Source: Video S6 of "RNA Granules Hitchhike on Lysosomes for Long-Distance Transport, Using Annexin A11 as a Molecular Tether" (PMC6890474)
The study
The authors ask how RNA granules, which have no membrane, are transported over long distances in cells, especially along axons. They use cultured cell lines, rat and human neurons and living zebrafish, and also study ANXA11, a protein mutated in some ALS patients.

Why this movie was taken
It is part of the in vivo imaging in zebrafish. Plasmids driven by a neuronal promoter (5kbneurod) were injected into zygotes, so a few cells of the posterior lateral line (pLL) ganglion express the tagged proteins. Embryos were imaged 3 days post-fertilization, in agarose with tricaine, by confocal microscopy of the pLL nerve in a single plane. Green: LAMP1, marking what the authors call lysosomes (neuronal LAMP1 vesicles include non-degradative ones). Magenta: CAPRIN1, an RNA granule protein. One merged panel; no mutant is labelled. The printed clock runs from 50 to 149 s, about 0.3 s per frame (methods: 3 frames per second). A scale bar is drawn, but its length is not given. Which end of the axon faces the cell body is not stated.

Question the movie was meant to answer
How do the LAMP1 and CAPRIN1 signals behave over time in living axons, and what relation, if any, is there between them?

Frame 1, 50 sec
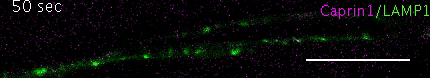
Sensory neurons of the posterior lateral line ganglion send long axons down the fish's flank, and two labelled processes, from one or more of the few expressing cells, run here side by side and converge at one end. Such axons depend on microtubule transport: in other neurons, kinesins carry cargo outward and dynein carries it back, with LAMP1 vesicles among the well-known passengers. RNA granules, condensates of RNA and proteins such as CAPRIN1, supply mRNA for local translation far from the nucleus, but have no membrane on which to recruit motors as vesicles do. The experiment asks whether they might travel with LAMP1 organelles.

At this moment the axons hold many discrete LAMP1 vesicles, unevenly spaced over a dimmer continuous signal that probably comes from smaller or out-of-focus carriers. CAPRIN1 is much sparser: most of its specks lie equally outside the axons and are probably detector noise. One elongated spot in the lower, brighter process carries both signals, a candidate granule–vesicle pair, while most bright LAMP1 vesicles show no obvious CAPRIN1. A single frame cannot separate attachment from chance overlap in a narrow axon, nor show which vesicles are moving; shared movement would be the stronger evidence.

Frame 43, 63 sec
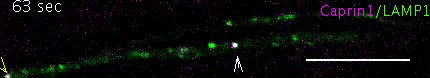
A CAPRIN1 granule and a LAMP1 vesicle are now travelling together down the lower axon, the shared movement that the first frame could not show. The pair (white arrowhead) enters at the unconverged end and runs toward the convergence, covering about 1.7 scale-bar lengths in 11 s with one brief slowing near 57 s and no reversal, and both signals stay together throughout. Such sustained, one-way motion fits a microtubule motor rather than diffusion, though kinesin or dynein cannot be named without knowing where the cell body lies. Probably the granule rides on the vesicle and borrows its motors. CAPRIN1 sits slightly ahead of LAMP1 in places, which could be real geometry or a lag between channels.

Ahead of the pair, a much fainter CAPRIN1 spot runs the same way for about half a scale-bar length from 51 to 53 s with no clear LAMP1. The axon's LAMP1 is dim at that end, so a weak carrier could be missed, but a granule moving alone cannot be excluded.

A LAMP1 vesicle without obvious CAPRIN1 moves ahead the same way but slows, so the pair closes on it: vesicles evidently move without granules too. A second double-labelled spot (yellow arrowhead) has just appeared at the converging end. The overlap noted at 50 s cannot be followed and may have been chance.

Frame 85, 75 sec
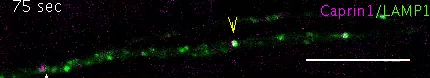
CAPRIN1 granules and LAMP1 vesicles now travel together in both directions along the lower axon. The first pair (white arrowhead) continues toward the convergence. The second (yellow) runs the opposite way, about 2.2 scale-bar lengths in 12 s. They overlap at 69 s, then continue on their original courses, most simply by passing on separate tracks. Because axonal microtubules in other neurons share one polarity, kinesin probably drives one direction and dynein the other. Repeated co-movement both ways makes chance overlap unlikely and fits granules riding on vesicles.

The first pair slows around the encounter, then speeds up, while the second gradually slows. A third double-labelled spot enters from the unconverged end, stalls at 71–73 s, then resumes. By 75 s the first granule has pulled ahead of a bright LAMP1 vesicle and has only weak LAMP1 itself; it probably overtook a neighbour, though partial separation is possible.

CAPRIN1 tends to sit on the same side whichever way pairs travel, so the earlier "slightly ahead" is probably channel misalignment.

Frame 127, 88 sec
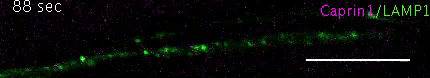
Three CAPRIN1–LAMP1 pairs share the lower axon, and the two marked ones leave it in opposite directions, neither seen to reverse. The yellow-marked pair recovers from its earlier slowing, covering about 1.6 scale-bar lengths in 7 s, and leaves by 83 s. At 78 s it passes the third pair, which has just stalled in its path. The two overlap, then separate with CAPRIN1 and LAMP1 on both, which favours stable tethering, though a small exchange between them would be missed.

The white-marked granule exits at about 79 s. Its LAMP1 stays weak along the shared stretch, as the yellow granule's did there at 64–67 s, and strengthens again near the edge of view. A carrier dipping partly out of the focal plane therefore fits better than separation.

The third pair keeps its CAPRIN1 while nearly still from 78 to 83 s, then runs about 0.9 lengths toward the convergence by 88 s. Its CAPRIN1 is weaker by then but still above that of ordinary LAMP1 vesicles, so a long stall neither sheds the granule nor disables the motors. In the upper axon, one vesicle with little obvious CAPRIN1 runs the same way from 82 to 88 s, consistent with granules being optional passengers.

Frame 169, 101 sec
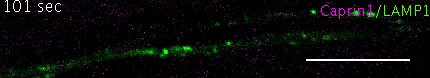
The third CAPRIN1–LAMP1 pair runs on toward the convergence, and its faint CAPRIN1 can no longer be followed once it nears the meeting of the axons at about 91 s. LAMP1 vesicles keep moving in both directions afterwards, so this traffic does not depend on a clear CAPRIN1 granule. In the upper axon, a compact vesicle runs away from the convergence, about 1.3 scale-bar lengths from 94 to 101 s without an evident pause. It could be the vesicle of 82–88 s after a reversal: that one reaches the convergence at about 89–90 s, and this one sets out from the same place within about a second. Vesicles of the lower axon also arrive there, so identity is uncertain, but this axon clearly carries two-way traffic. Some overlapping CAPRIN1 is possible at 94–99 s but weak, so it is at best a candidate pair.

In the lower axon, a bright LAMP1 vesicle moves about one scale-bar length toward the convergence from 92 to 99 s, slowing into a crowded stretch, while another approaches from the convergence. Neither carries clear CAPRIN1, which supports granules being occasional passengers on a busier vesicle stream, though faint granules would be missed.

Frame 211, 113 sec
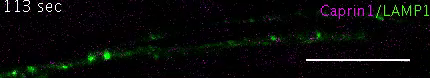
The lower axon carries a stream of LAMP1 vesicles away from the convergence, each starting and stopping on its own. Two that set out close together at 101 s probably move in step until 105 s. The follower then nearly stalls for about 5 s and later creeps on. The leader goes about 0.25 scale-bar lengths farther, pauses beside other vesicles from 106 to 108 s, and probably resumes, about 0.6 lengths in all by 109 s. Since the two stop at different places and times in the same axon, the stalls are probably local: motors detaching, opposing motors pulling, or an obstacle on that track.

Nearer the convergence, a possible new granule–vesicle pair trails a LAMP1-only vesicle in the same direction. Weak overlapping CAPRIN1 recurs from 102 to 107 s as it moves about 0.7 scale-bar lengths at a nearly even pace. It is weaker evidence than the marked pairs, because the granule signal is faint, and vesicle identities become uncertain where it closes on the vesicle ahead.

In the upper axon, a vesicle probably runs the opposite way, about half a scale-bar length from 105 to 107 s, so two-way traffic persists there.

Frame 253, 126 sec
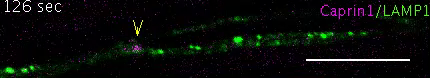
A bright CAPRIN1–LAMP1 pair enters the axon, the first since about 83 s. It appears at the converging end at 118–119 s (yellow arrowhead) with both signals strong and overlapping, and runs away from the convergence, covering about 1.3 scale-bar lengths by 126 s at a nearly even pace with no evident pause. Its direction and speed, about 0.2 scale-bar lengths per second, resemble those of the first yellow-marked pair, so the same class of motor probably drives both.

At 120 s it passes a bright, stationary LAMP1 vesicle, which stays behind. Both signals then weaken and blur, and from 122 s the granule carries only faint LAMP1. Both earlier marked granules also had faint LAMP1 along this stretch, so a carrier slipping partly out of the single focal plane fits best, but detachment cannot be excluded. From about 125 s a second, fainter CAPRIN1 patch follows about 0.1 lengths behind, equally blurred.

Ahead of it, two bright LAMP1 vesicles without clear CAPRIN1 advance together from 122 to about 124 s, then part as one probably slows. The field dims briefly at 118 s, so the wider increase in bright vesicles after that partly reflects refocusing.

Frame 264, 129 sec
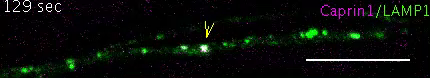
The yellow-marked CAPRIN1 granule keeps its pace away from the convergence, and its LAMP1 partner is plain again. It covers about 0.65 scale-bar lengths in 3 s, still about 0.2 per second, slowing only at the very end. Both signals sharpen together by 128 s into one compact, strongly double-labelled spot, as at its entry. This favours the earlier reading that the carrier was partly out of focus, and weakens the idea of a granule travelling alone.

At 126–127 s the pair passes a bright LAMP1 vesicle that stays nearly still or drifts slowly the other way. LAMP1 strengthens soon after, but CAPRIN1 strengthens with it and that vesicle remains visible behind, so refocusing fits better than material picked up in passing.

The fainter CAPRIN1 spot behind it sharpens too, and from about 128 s carries visible LAMP1 at similar or greater speed, probably a second granule–vesicle pair. Ahead, a large LAMP1 vesicle without clear CAPRIN1 moves about 0.6 lengths in under 3 s, slightly faster than the marked pair, until it meets oncoming vesicles. A granule therefore does not obviously slow its carrier, while smaller vesicles between them move more slowly.

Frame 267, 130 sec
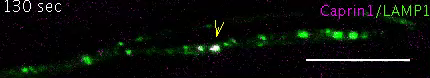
The marked CAPRIN1–LAMP1 pair keeps moving away from the convergence but slows to roughly half its earlier speed, covering about 0.1 scale-bar lengths in a second. Both signals stay together, so the slowing affects granule and carrier alike, as expected if they are tethered.

The double-labelled follower advances about 0.16 lengths and closes the gap. A LAMP1-only vesicle probably passes it in the opposite direction: it lies between the two pairs, overlaps the follower, then appears behind it. The follower emerges still carrying CAPRIN1, which again argues against granules being easily transferred between vesicles.

Around them, LAMP1-only vesicles run both ways at about 0.15–0.2 lengths per second, one in the upper axon heading toward the convergence, while one in the shared stretch barely moves. Each vesicle's motors evidently act independently.

The large LAMP1 vesicle ahead has run into oncoming vesicles and can no longer be told apart in the group they form, so it stops being a useful comparison for the speed of a granule carrier.

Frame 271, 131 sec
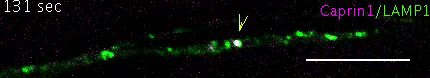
The marked CAPRIN1–LAMP1 pair recovers speed, so its slowing at 130 s was brief: it moves about 0.2 scale-bar lengths in just over a second, close to its earlier pace. The two signals still move as one, as expected of a tethered granule. The follower covers only about half that distance and falls behind, its signals now dim and diffuse, perhaps partly out of focus. The pairs are therefore not linked to each other, and their motors probably work independently.

A LAMP1-only vesicle trails just behind the marked pair at similar speed, briefly merging with its tail and then separating without visible CAPRIN1. Another LAMP1-only vesicle farther ahead moves about 0.25 lengths the same way, so granule-bearing and granule-free carriers reach comparable speeds here.

The upper axon carries vesicles both ways at once, each about 0.3 lengths. Near the convergence, two opposing vesicles meet and overlap; whether they pass is not yet clear.

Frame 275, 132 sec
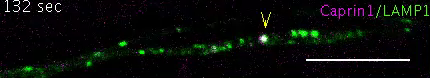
The marked CAPRIN1–LAMP1 pair keeps moving away from the convergence, covering about 0.25 scale-bar lengths in just over a second (close to 0.2 per second), with its two signals inseparable. Its double-labelled follower stays almost in place, so the gap between them nearly doubles. Carrying a granule therefore does not set a vesicle's behaviour. The follower stalls in the same short stretch where the marked pair slowed at 129–130 s, so a local feature of the track may hold up both, but the marked pair got through within about a second, so each carrier's own motors probably matter too. The LAMP1-only vesicle trailing the marked pair also lags.

Near the convergence, the overlapping vesicles resolve: two leave in the outward direction, one into each axon, while a third moves toward the convergence. They evidently pass rather than merging for good, as expected if several tracks are available. The one in the lower axon is about as fast as the marked pair.

Ahead of the pair, a LAMP1 vesicle comes the opposite way, slows and bunches against nearly stationary ones. This crowd lies in the pair's path and may test whether the granule stays attached.

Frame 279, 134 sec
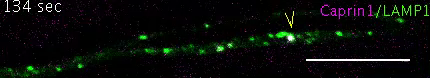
The marked CAPRIN1-LAMP1 pair now goes through the crowd with its granule still attached, the test set up at 132 s. It covers about 0.26 scale-bar lengths, its steps shortening to roughly two-thirds as it draws level with the crowd, a modest slowing that may reflect drag or crowding. Bright LAMP1 vesicles slide past it toward the convergence along one flank, while a dimmer one passes along the other. This side-by-side passing is good evidence that opposing cargo uses separate tracks. The vesicles left behind show no clear CAPRIN1, again favouring stable tethering over transfer.

The crowd itself was a temporary meeting: at least one member probably leaves outward, about 0.25 lengths, while others head inward. Farther out, another LAMP1-only vesicle approaches faster than the pair, about 0.36 lengths.

The double-labelled follower barely moves, keeping its CAPRIN1 through the stall, while two LAMP1 vesicles in the upper axon run outward. Those run in the other axon, so they show that transport in general is intact but not whether the stall lies in the follower's motors or in its local track.

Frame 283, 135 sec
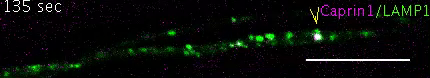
The marked CAPRIN1–LAMP1 pair leaves the crowd and regains its pace: after one more short step beside the crowd, its steps lengthen by more than half, for about 0.26 scale-bar lengths in all. That timing supports local drag or obstruction rather than lasting motor loss. Its two signals stay together, while one LAMP1 vesicle left behind stands nearly still without clear CAPRIN1.

The bright LAMP1 body that slid past moves toward the convergence, slows, and separates into about three vesicles, so it was a cluster rather than one organelle. Farther out, two LAMP1-only vesicles meet and most simply pass, the inward one covering about 0.36 lengths. Another inward vesicle now draws alongside the pair's flank, a further chance for transfer or passing.

The double-labelled follower probably creeps forward again, though a neighbouring spot blurs its identity. In the upper axon, two granule-free vesicles run steadily outward, each about as fast as the marked pair, further evidence that a granule is little burden.

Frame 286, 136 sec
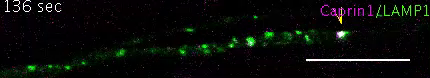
The marked CAPRIN1–LAMP1 pair passes two oncoming vesicles with its granule still attached and hardly slows. It moves about 0.22 scale-bar lengths outward in nearly even steps. The vesicle that drew alongside its flank at 135 s slides behind it toward the convergence. A second one probably overlaps the pair head-on and emerges behind, and neither carries clear CAPRIN1 afterwards. That again favours a stable tether over transfer. Because single oncoming vesicles cost the pair so little speed, its slowing at 134 s probably needed a denser or more stationary crowd, if crowding was the cause. A third inward vesicle has just reached the pair's leading side, so the stronger LAMP1 there probably belongs to the newcomer.

The double-labelled follower does creep outward again, by about 0.1 lengths. It lets one inward vesicle by and overlaps another, so its bright LAMP1 is probably shared. Its neighbour from the separated cluster stays put, while two granule-free vesicles in the upper axon keep running outward.

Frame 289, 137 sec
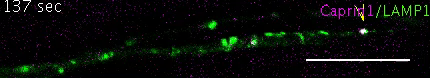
The marked CAPRIN1–LAMP1 pair keeps its pace outward, about 0.22 scale-bar lengths in a second, as it passes a third oncoming vesicle. That LAMP1 vesicle, which had overlapped its leading side, emerges behind without clear CAPRIN1 and travels a similar distance toward the convergence. The pair remains strongly double-labelled after separating, so it has LAMP1 of its own and the overlap was a passing, not a transfer.

The double-labelled follower nearly stalls again, moving only about 0.03 lengths. A LAMP1-only vesicle separates from it toward the convergence, leaving dimmer LAMP1 around the CAPRIN1 spot, which supports the earlier reading that its brightness was shared. The departing vesicle then meets an outward-moving one, so new crowds form wherever opposing streams coincide.

In the upper axon, two granule-free vesicles still run outward at about 0.2 lengths per second, close to the marked pair. The granule therefore still shows no visible cost to transport, while the follower's stall remains specific to its own carrier or track.

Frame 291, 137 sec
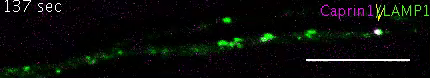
The marked CAPRIN1–LAMP1 pair keeps running outward in two even steps, about 0.14 scale-bar lengths in roughly 0.7 s (still near 0.2 per second), with its signals together. A single granule-free vesicle in the upper axon covers the same distance, so the granule still shows no measurable drag.

The meeting seen at 137 s now resolves: two bright LAMP1 vesicles touch, merge into one outline, then separate. Most simply, they pass, one going outward and one toward the convergence, each at about 0.11–0.13 lengths, with smaller vesicles between them. Their brief merging is therefore probably optical overlap in a narrow axon rather than fusion, though an exchange of identities or a rebound cannot be excluded.

The double-labelled follower resumes moving outward, about 0.09 lengths, so its stall was a pause rather than permanent detachment from the track. It now runs into an inward-moving LAMP1 body that overlaps its CAPRIN1, making its LAMP1 brightness unreliable again and posing another test of the tether.

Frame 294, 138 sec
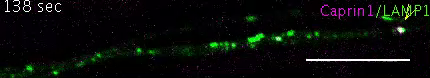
The double-labelled follower passes the tether test set up in the last note: it pulls free of the oncoming LAMP1 body on the outward side with its CAPRIN1 still attached. It advances about 0.14 scale-bar lengths, mostly in one longer step as the two separate. The LAMP1 body slips back about 0.08 lengths toward the convergence without clear CAPRIN1. The follower keeps LAMP1 of its own once apart, so it is a genuine granule–vesicle pair rather than a granule borrowing a neighbour's brightness.

The inward body then meets an outward LAMP1 vesicle. They form one elongated chain that barely moves in the last step, so passing, stalling and rebound all remain possible.

The marked pair runs outward about 0.22 lengths in a second, matched by a granule-free vesicle in the upper axon that dims, probably leaving focus. Another inward vesicle, covering about 0.2 lengths, now nears the follower.

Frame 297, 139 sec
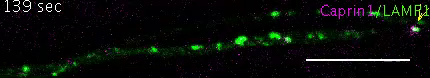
The double-labelled follower passes a second oncoming vesicle and keeps its CAPRIN1. It barely moves while that LAMP1 vesicle slides by toward the convergence, then jumps outward once clear, for about 0.1 scale-bar lengths in all. Its last step nearly matches that of a granule-free vesicle in the upper axon, so its repeated stalls probably reflect encounters or its own motors more than the weight of a granule.

The marked pair, signals still together, slows to about 0.14 lengths in a second with no obvious obstacle beside it. Crowding may therefore not explain every slowing, but the axon's LAMP1 is dim at this end, so a dim obstacle could be missed. The upper-axon vesicle holds about 0.23 lengths and brightens again, which supports the earlier view that its dimming was focus.

The stalled chain opens briefly: its bright bulk moves about 0.1 lengths toward the convergence and draws back into one outline, while a smaller vesicle probably leaves outward and meets the one that passed the follower. Passing fits best, though identities are uncertain.

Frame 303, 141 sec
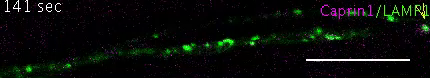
The two CAPRIN1–LAMP1 pairs swap behaviour, so neither stalling nor running is a fixed property of a granule carrier. The follower now runs outward in nearly even steps, about 0.43 scale-bar lengths in 2 s, reaching the 0.2 per second typical of the marked pair earlier. The marked pair first stands still, then creeps about 0.1 lengths with its signals together, so the gap narrows by about a quarter.

A LAMP1-only vesicle separates near the follower and trails it at similar speed, again showing little cost of a granule. The follower crosses an almost stationary vesicle and keeps CAPRIN1, then blends with another ahead.

The large cluster edges about 0.12 lengths toward the convergence and opens into a compact vesicle beside a curved LAMP1 body, probably a vesicle chain, though a bent tubule is possible. Behind it, a vesicle pauses, then abruptly runs inward. In the upper axon, one outward vesicle has roughly halved its speed, so slowing also affects granule-free carriers.

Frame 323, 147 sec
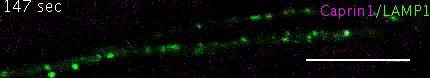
The follower CAPRIN1–LAMP1 pair now makes its longest clear run, about 0.8 scale-bar lengths outward from 141 to 144 s, and leaves view by 145 s with both signals together. It follows the marked pair, already gone by 142 s. At about 0.25 lengths per second it matches a mostly granule-free vesicle in the upper axon, so its earlier stalls were temporary and a granule still shows no visible cost.

At 144 s the follower crosses another double-labelled spot, which enters at the unconverged end about a second earlier. They overlap briefly and probably pass. The newcomer covers about 0.8 lengths toward the convergence by 147 s, with CAPRIN1 plain again from 145 s. It is in view before the follower leaves, so it is not the follower returning. The marked pair after a reversal is possible but unlikely, since its CAPRIN1 was about twice as bright. A dimmer candidate pair nearer the convergence, which probably ran outward until 143 s, stays nearly still.

The LAMP1 crowd breaks up toward the convergence. Its compact leader stands still until 143 s, then probably moves off as the vesicles behind spread into a line and follow. The curved body resolves into separate vesicles by 142 s, favouring a chain over a bent tubule.

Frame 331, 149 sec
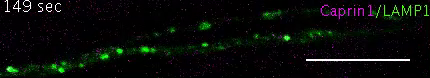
The inbound CAPRIN1–LAMP1 pair keeps running steadily toward the convergence. It covers about 0.6 scale-bar lengths in 2 s, near 0.25 per second, with both signals together. Around 148 s it crosses an outward-moving LAMP1 vesicle and keeps its granule, again fitting a stable tether. By 149 s it reaches the nearly stationary candidate pair and overlaps it, so the bright final spot cannot be assigned to one carrier, and whether they pass, stall or exchange material stays open. At the same time another double-labelled spot enters from the converging end and moves outward, probably a further pair.

Many granule-free vesicles also run inward: two in the upper axon cover about 0.5 and 0.3 lengths, and one in the lower axon pauses, then runs about 0.4. The stationary candidate and a vesicle creeping outward near the convergence rule out simple sample drift.

Overall, the movie supports CAPRIN1 granules riding on a minority of LAMP1 vesicles in both directions. Co-movement alone cannot identify the tether or show that granules need it.

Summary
Sensory axons of the lateral line ganglion carry LAMP1 vesicles both ways, probably with kinesins and dynein on microtubules, and a minority carry a CAPRIN1 granule. At 50 s the two signals overlapped in one spot, but nothing showed they were attached. From about 52 to 83 s, one marked pair ran toward the axons' convergence and another away from it; they crossed at 69 s. A third pair entered at 69 s, stalled at 71–74 and 78–83 s, and ran on toward the convergence until its granule became too faint at about 91 s. LAMP1 traffic then continued with few clear granules. At 118–119 s a bright pair entered and ran away from the convergence, its LAMP1 faint at 122–126 s but plain again by 128 s. It passed a crowd of vesicles at 133–135 s and left view by 142 s. A double-labelled follower stalled repeatedly, then ran at about 0.25 scale-bar lengths per second, crossed an inbound pair at 144 s and left by 145 s. The inbound pair ran toward the convergence until 149 s. Pairs paused and resumed, and most vesicles showed no clear granule.

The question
The movie answers clearly that some CAPRIN1 granules move together with LAMP1 vesicles in living axons, in both directions. The best evidence is at 52–83 s, 128–141 s (132 and 137 s above) and 145–149 s, when both signals share runs, slowing and restarts. Chance overlap cannot easily explain this. It answers only partly how they are related: a granule physically tethered to a vesicle fits best, but the movie does not identify the tether, test ANXA11 or show that granules need LAMP1 vesicles. In cultured human neurons, keeping lysosome-related vesicles out of axons depletes many axonal mRNAs (PMC11156585), which supports such a need elsewhere. LAMP1 weakened around three marked granules in the same stretch near the convergence and strengthened beyond it, so focus explains this better than separation. A faint CAPRIN1 spot without clear LAMP1 at 51–53 s leaves unaccompanied movement possible. Kinesin and dynein directions cannot be assigned without the cell body's position, although lysosome transport toward the cell body in this nerve depends on Jip3, probably by linking lysosomes to dynein (PMC3585007).

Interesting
1. Granules stay with their carriers through repeated encounters (69, 78, 134–139 s), including two meetings between granule-bearing vesicles, so the tether may resist exchange between vesicles. Fairly confident, though small transfers would be missed. Photoconverting one granule's CAPRIN1 and following it through crossings would test this.

2. Granule-bearing and granule-free vesicles reach similar speeds (126–128, 132–144 s), so a granule may add little drag, or pairs may recruit more motors. Moderately confident, because few pairs were seen. Kymographs from many axons, comparing speed and pausing against CAPRIN1 intensity, would test it.

3. Pauses may be set by local conditions. The marked pair slowed at 129–130 s in the same short stretch where its follower then stalled until about 133 s, and it slowed again beside a vesicle crowd at 134 s. Coincidence is possible: single oncoming vesicles cost it little, and it also slowed at 139 s without an obvious obstacle. Low confidence. Faster volumetric imaging with labelled microtubules could relate pauses to local vesicle density and track ends.

